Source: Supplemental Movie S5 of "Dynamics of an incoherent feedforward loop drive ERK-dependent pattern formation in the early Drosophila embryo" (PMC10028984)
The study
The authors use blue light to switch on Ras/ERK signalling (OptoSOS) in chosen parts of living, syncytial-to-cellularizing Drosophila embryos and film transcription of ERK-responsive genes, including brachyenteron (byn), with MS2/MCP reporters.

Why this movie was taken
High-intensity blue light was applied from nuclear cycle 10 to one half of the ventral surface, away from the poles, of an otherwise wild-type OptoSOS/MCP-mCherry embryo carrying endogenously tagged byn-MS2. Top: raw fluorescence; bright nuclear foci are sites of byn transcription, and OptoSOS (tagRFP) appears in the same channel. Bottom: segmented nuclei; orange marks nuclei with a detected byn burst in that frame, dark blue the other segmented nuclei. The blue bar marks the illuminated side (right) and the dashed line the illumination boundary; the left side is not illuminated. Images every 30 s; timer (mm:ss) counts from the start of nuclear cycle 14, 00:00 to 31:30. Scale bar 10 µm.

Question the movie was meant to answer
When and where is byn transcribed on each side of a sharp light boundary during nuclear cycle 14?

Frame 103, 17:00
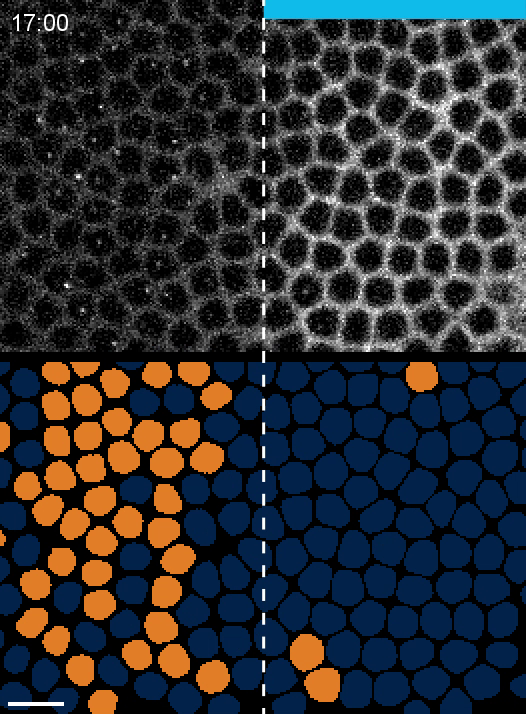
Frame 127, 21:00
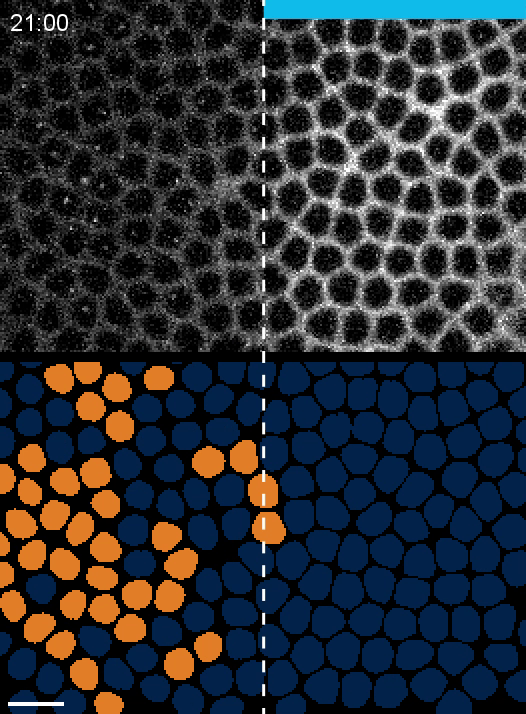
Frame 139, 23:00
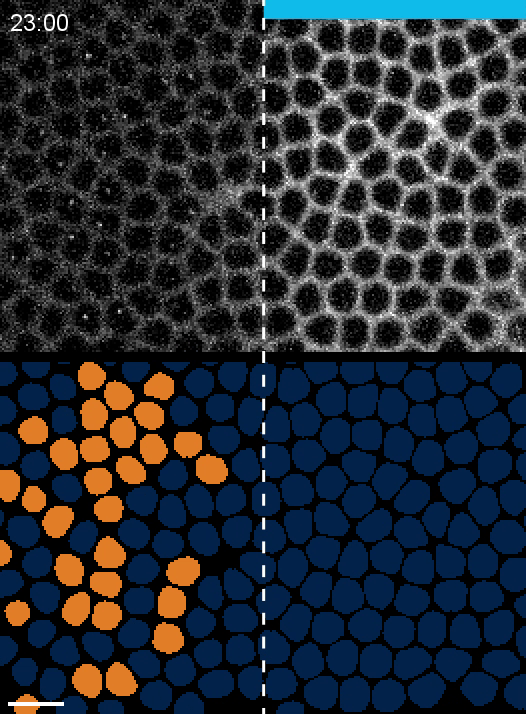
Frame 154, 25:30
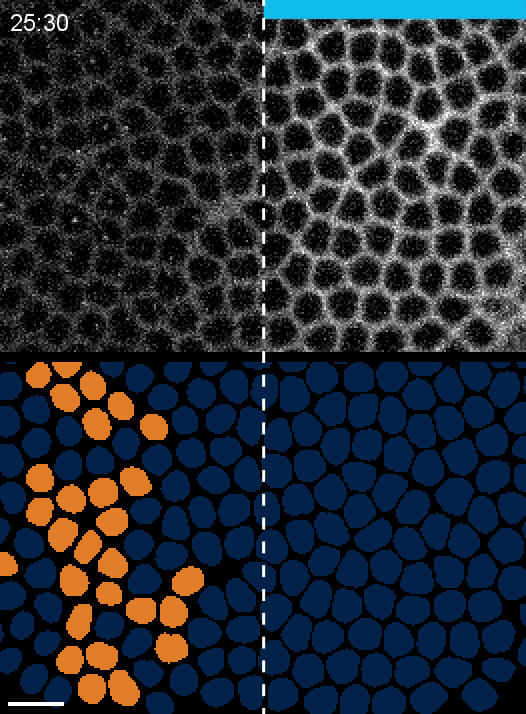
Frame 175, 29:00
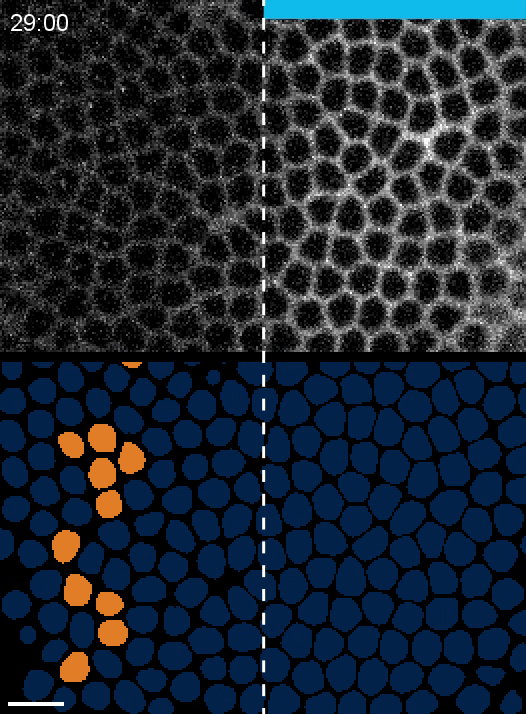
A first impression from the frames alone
A sharp light step yields a stripe that refines to about two nuclei wide, well away from the light. Seen: the active unlit field loses nuclei from both flanks. By 18:00-18:30 part of it forms near-straight files parallel to the edge, and at 29:30 most active nuclei lie in a file about two nuclei wide, roughly 28-34 µm from the light, with only a few outside it. It then breaks up. The notes describe narrowing, but not this regular, edge-parallel geometry. Known: endogenous byn is also excluded where Huckebein is high and needs Tailless. Inference: a light edge may be enough to create a secondary band-pass readout. Refinement towards a fixed distance could reflect crossing activator and repressor profiles. Uniform stochastic decay would thin the field without sharpening it.

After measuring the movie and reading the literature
Gene stripe beside the light narrows with time
In one fly embryo lit on one half, the band of gene activity that persists on the dark side shrinks over half an hour to a strip about two nuclei wide, roughly 30 µm from the light, mainly because nuclei nearer the light fall silent first; the paper already reports the stripe and a cause for it, and shows that its position differs between embryos.

When half of the ventral surface is lit, byn first switches on across both halves, then disappears from the lit half and lingers in the dark half. The first reader noticed that the lingering field itself shrinks to a two-nucleus strip some 30 µm from the light.

Three tests could not be run: no replicate covers the late period, no movie moves the edge, and neither Huckebein nor Tailless was imaged in this embryo. The cause and any fixed distance are therefore untested here.

The narrowing is real in this embryo. Active dark-side nuclei fall from 41 at 17:00 (SD 9.9 µm) to 14 at 29:30 (SD 5.2), 12 of them 24-36 µm from the edge. Random thinning does not give so narrow a band at 28:30-30:00 (p<=0.002), and permuting 47 tracked nuclei agrees (0 of 10,000). The strip is brief, about 29:00-30:30; by 31:00 only 3 of 7 lie in it, and several intermediate times fit random thinning.

Nuclei near the light stop first. In 54 tracked nuclei within 30 µm, last activity rises with distance (rho 0.74), in each third of the image separately. Activity at or after 28 min is seen in 1 of 22 nuclei at 0-12 µm and 17 of 23 at 24-36 µm.

Two parts of the description are too strong. The straight files at 18:00-18:30 are what packed nuclei show under a smooth profile (p=0.40, 0.21). And loss from the far side is uncertain: last activity falls beyond 30 µm (n=29, p=0.009, a cut chosen afterwards), but not over 24-47 µm (p=0.24), nor between 7 outer and 19 central nuclei that were on earlier (p=0.35). Spots there are dim and hard to score.

The best explanation, inferred, is the authors' own. Activated components spread from the lit half; the repressor Huckebein arrives earlier where the signal is stronger and in other embryos falls off by about 30 µm, while the activator Tailless extends to about 50 µm (Fig. S5D).

The paper reports this stripe, cites this movie for it, shows it to 20 min and draws a broad domain becoming a stripe. It does not plot width or shut-off time against distance. It states that position varies between embryos, and one of four is oblique, which argues against a fixed distance. A later paper lists byn among genes whose broad expression refines. What remains is a sound but ordinary measurement from one embryo.

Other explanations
1. Uniform stochastic dropout. FOR: counts fall steadily, and 22:00-24:30 and 26:30-27:00 fit random thinning. AGAINST: tracked-nucleus permutation (0 of 10,000), last-on gradient. Under 5% as the sole cause; a shared late decline is probably superimposed.
2. Detection loss on the outer flank (curvature, dimness, edge of field). FOR: at 28-32 min mask-on foci at 36-46 µm are dim (26 versus 40 at 24-36 µm) and calls match raw foci poorly (AUC 0.62 versus 0.87); foci were picked manually. AGAINST: raw threshold gives the same centre peak. About 30% for part of the outer loss; it does not readily explain the near flank.
3. Regular files as a distinct pattern. FOR: the eye picks out columns. AGAINST: p=0.2-0.6 against a smooth profile at the seven times tested. About 5%.
4. A fixed distance set by the circuit. FOR: mean stays about 27-32 µm from 25:00 in this embryo. AGAINST: the supplement states that position varies; 1 of 4 embryos at 15 min is oblique. About 10%; untested late.
5. Stray light or OptoSOS spread. FOR: OptoSOS recruitment has a tail in the unlit side (Fig. S5B). AGAINST: light drops sharply (Fig. S5A). It would change where the gradient arises, not the stripe logic. About 10%.
6. Endogenous terminal byn. AGAINST: the region has no byn without light (Fig. S1). Under 2%.

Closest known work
Nearest: PMC10028984 (source; opened). Same: the stripe in the unlit region, its persistence, graded Tll/Hkb, the incoherent-feedforward explanation. Left as new: only the time-by-distance measurement and the 20-31 min narrowing in the movie.
PMC13252119 (Abd-B dose paper; opened). Lists byn among 'stripe-forming genes whose initially broad expression refines over time', citing Ho et al. 2023 and Keenan et al. 2022. So byn refinement is in print. Differs: does not measure the light-edge strip.
PMC11741313 (Torso pYtag; opened). Same: a narrow active domain makes a broader ERK gradient, attributed to diffusion. Differs: no byn strip in the passages read.
PMC3038866 (FFL theory; opened). Same: incoherent feedforward loops read a gradient as one stripe. Differs: theory; no light-edge time course.
Not opened: Keenan et al. 2022 (known through citations; not found by searches 21 and 26) and PMC10482391, the published version of the source (not readable), so a width plot in either cannot be excluded.

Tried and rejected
Edge-parallel files as extra order: no excess over a smooth profile. Uniform dropout as sole cause: rejected, although several intermediate times fit it. Drift as the cause of the inward shift: about 3.7 µm in x, mostly before 12 min; left tracks move a median 0.5 µm. Mask-only artefact: raw foci peak at the same place, but that detector is noisy (10% of late near-edge nuclei with no byn call exceed 33), so it supports only the peak. Far-flank retreat as a separate event: not established; one post hoc test supports it (n=29, p=0.009) and two do not (n=40, p=0.24; 7 versus 19, p=0.35). The x>=20 µm narrowing (p=0.009) includes inner nuclei, so it does not isolate the far flank. Constant distance across embryos: not supported by Fig. S4.

